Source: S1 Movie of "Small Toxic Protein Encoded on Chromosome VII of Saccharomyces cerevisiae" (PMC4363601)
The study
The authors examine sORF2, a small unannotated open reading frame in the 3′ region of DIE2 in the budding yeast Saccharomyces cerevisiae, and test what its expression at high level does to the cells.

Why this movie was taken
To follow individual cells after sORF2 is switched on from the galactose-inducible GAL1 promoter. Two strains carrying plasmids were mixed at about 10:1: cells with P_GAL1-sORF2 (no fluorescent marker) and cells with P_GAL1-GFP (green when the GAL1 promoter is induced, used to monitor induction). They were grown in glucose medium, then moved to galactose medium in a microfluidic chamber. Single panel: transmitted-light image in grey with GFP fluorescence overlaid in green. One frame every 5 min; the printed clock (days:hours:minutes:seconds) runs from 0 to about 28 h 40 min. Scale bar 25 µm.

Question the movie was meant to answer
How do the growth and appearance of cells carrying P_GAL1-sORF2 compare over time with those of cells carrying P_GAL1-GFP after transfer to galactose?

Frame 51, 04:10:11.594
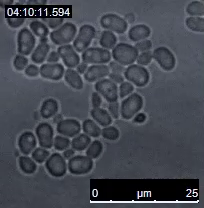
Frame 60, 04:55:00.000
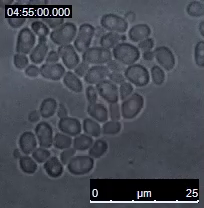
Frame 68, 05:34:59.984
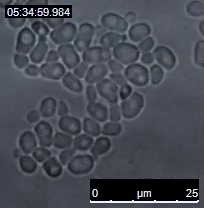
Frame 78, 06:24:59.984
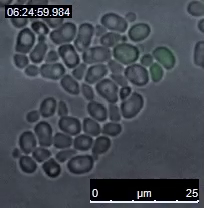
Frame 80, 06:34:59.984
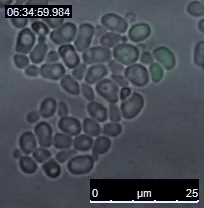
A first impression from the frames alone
The medium change, or a restart of recording, may fall near 4 h 10-15 min rather than at clock zero. Seen: cells bud at a glucose-like pace until about 4 h 10 min. The inert body then vanishes within five minutes, by 4 h 15 min. One lower-group cell abruptly becomes refractile by 4 h 20 min, and budding nearly stops over the next hour. The background also changes, from bluish grey in every sampled frame to 4 h 10 min to grey with red and green noise by 4 h 50 min. The 4 h 10 min stamp is one of a few that are 11 s late. Inference: galactose may have reached the cells at about this time, or acquisition or the GFP overlay may have restarted. The clear GFP signal at 6 h to 6 h 25 min would then be a lag of about two hours, not six, and the lack of GFP before 4 h 10 min would not prove that GAL1 was off. The alternative is slow depletion of residual glucose with an unrelated recording change.

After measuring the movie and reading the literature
Yeast stop growing four hours into the movie
In this one movie, yeast supposedly already in galactose keep growing for nearly four hours and then slow, and four harmless green control cells make no visible new bud from about 5 to 11 hours; this fits glucose running out near four hours, while the supposed signs of a recording restart are compression noise and a clock offset that recurs every fifty minutes.

Untested first: no glucose measurement, pump log or GFP exposure log is available, and there is one movie, so cause is inferred.

Yeast moved from glucose to galactose usually stop growing for hours. These cells, nominally in galactose from clock zero, grow for almost four hours. The first reader proposed that the medium changed or recording restarted near 4:10.

The growth change is real. Cell-covered area flattens at 3.92 h for the whole field (bootstrap 3.75-4.08), 4.00 h for the upper group and 3.58 h for the lower. The groups are not tightly synchronous, and small buds enlarge to about 5 h. Slowing begins before 4:10.

The restart clues fail. The late stamp occurs on 34 of 34 tenth frames. The background tint shifts at frame 50, before the event, reverts at frame 55, and is exceeded later, as compression would do. The inert body does vanish and one cell does become refractile and shrink, but these are single objects; other cells did not move, and another body arrives as abruptly at frame 121.

Green fluorescence clears noise at 5:30-5:45 in 2 of 2 regions, about 1.6-1.8 h after growth slows. The controls pause as well: 0 of 4 large green cells show a new bud from 5:00 to 11:00, and the first appears at 11:25-11:50, although a small green daughter enlarges meanwhile. In the lower group, none of the 17 unmarked bodies counted at frame 78 shows a new attached bud in the later frames sampled; one body arrives from elsewhere. Against a simple picture, about ten unmarked cells below the green group descend from or join late arrivals and do proliferate.

Published single-cell work reports a six-hour pause after such a shift, and faster induction when a little glucose is present. Diauxic cultures show the same order of events. The best inference is that usable glucose ended at about 3.5-4.5 h (about 75%). Methods place the transfer before loading, favouring carried-over glucose over a deliberate switch.

The paper says sORF2 cells stopped proliferating when GFP induction was observed. Fig 2B, with stills about every three hours, does not show that growth slowed earlier or that green controls paused. In this movie the strains separate later, when green cells resume budding. The plate assay supports toxicity independently, so only the timing argument weakens. This is a known carbon-shift lag, useful as a caution about the time axis.

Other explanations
1. Deliberate switch in the chamber near 3.5-4.2 h, about 25% (counted above). For: kink in 2 of 2 groups; a body lost at 4:10-4:15. Against: Methods; lower and upper breakpoints differ by about 0.4 h; slowing precedes the body's loss; no displacement; bodies come and go at other times.
2. Restart of acquisition or overlay at 4:10, under 3%. Against: stamp on 34 of 34 tenth frames; colour excursion starts early and reverts; no GFP step until over an hour later. Whether GFP was exposed before 5 h cannot be proved from the overlay.
3. Pure galactose from zero with a long GAL lag, about 15%. For: Methods; 6.4 h to 10% Gal3p published. Against: that lag comes with an immediate pause; these cells grow for nearly 4 h.
4. sORF2 toxicity alone causes the kink, about 7%. For: most cells are unmarked, and a refractile change appears at 4:20. Against: 0 of 4 large green cells bud from 5 to 11 h. Only 4 cells, so weak on its own.
5. Focus drift: unlikely; the kink persists in contrast-selected frames.

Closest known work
Nearest: PMC5293160 (opened): single cells shifted from long-term glucose to galactose in a microfluidic device; 6-h pause, long variable GAL induction, viability loss, and 0.15-0.30% glucose shortening induction from 6.4 to 2.1 h. Same: pause and GAL delay. Differs: switch time controlled, no toxic ORF, pause immediate. Left as new: only that this movie's time zero is probably not the loss of glucose, and that its green controls pause too.
PMC4308108 (opened): diauxic lag in glucose + galactose, 0-9 h, mean 3.2 h; an S288C derivative has a prominent lag. Same order of events; bulk cultures, known sugars.
PMC6212832 (opened in passages): glucose-to-galactose lag in single cells; GAL and respiration genes induced before regrowth, as for GFP here.
PMC6211830, PMC4307983: seen in search only.

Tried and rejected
Late stamp as restart marker; colour change; bulk displacement by flow; a GFP switch-on step near 4:10, none, though the same measure detects the later ramp. My first GFP boxes and lower-group mask were misplaced: GFP onset 5:50-6:05 and lower breakpoint 3.83 h are withdrawn for a check values. The whole-field breakpoint was unchanged at 3.92 h. Extrapolated GFP onsets, 5.95 and 4.88 h, used the misplaced boxes and are discarded. The inert-body intensity box was also misplaced; its loss rests on direct viewing. Early green-mask areas (6.9-7.3 h) are inflated by a low threshold. A secondary local slope of 0.13 per h near 5 h shows that growth had not fully ended. Against a simple 'unmarked cells do not resume': one unmarked cell arrives below the green group between frames 99 and 105, and unmarked cells multiply there to about ten by frame 345; their origin and plasmid status are unknown.

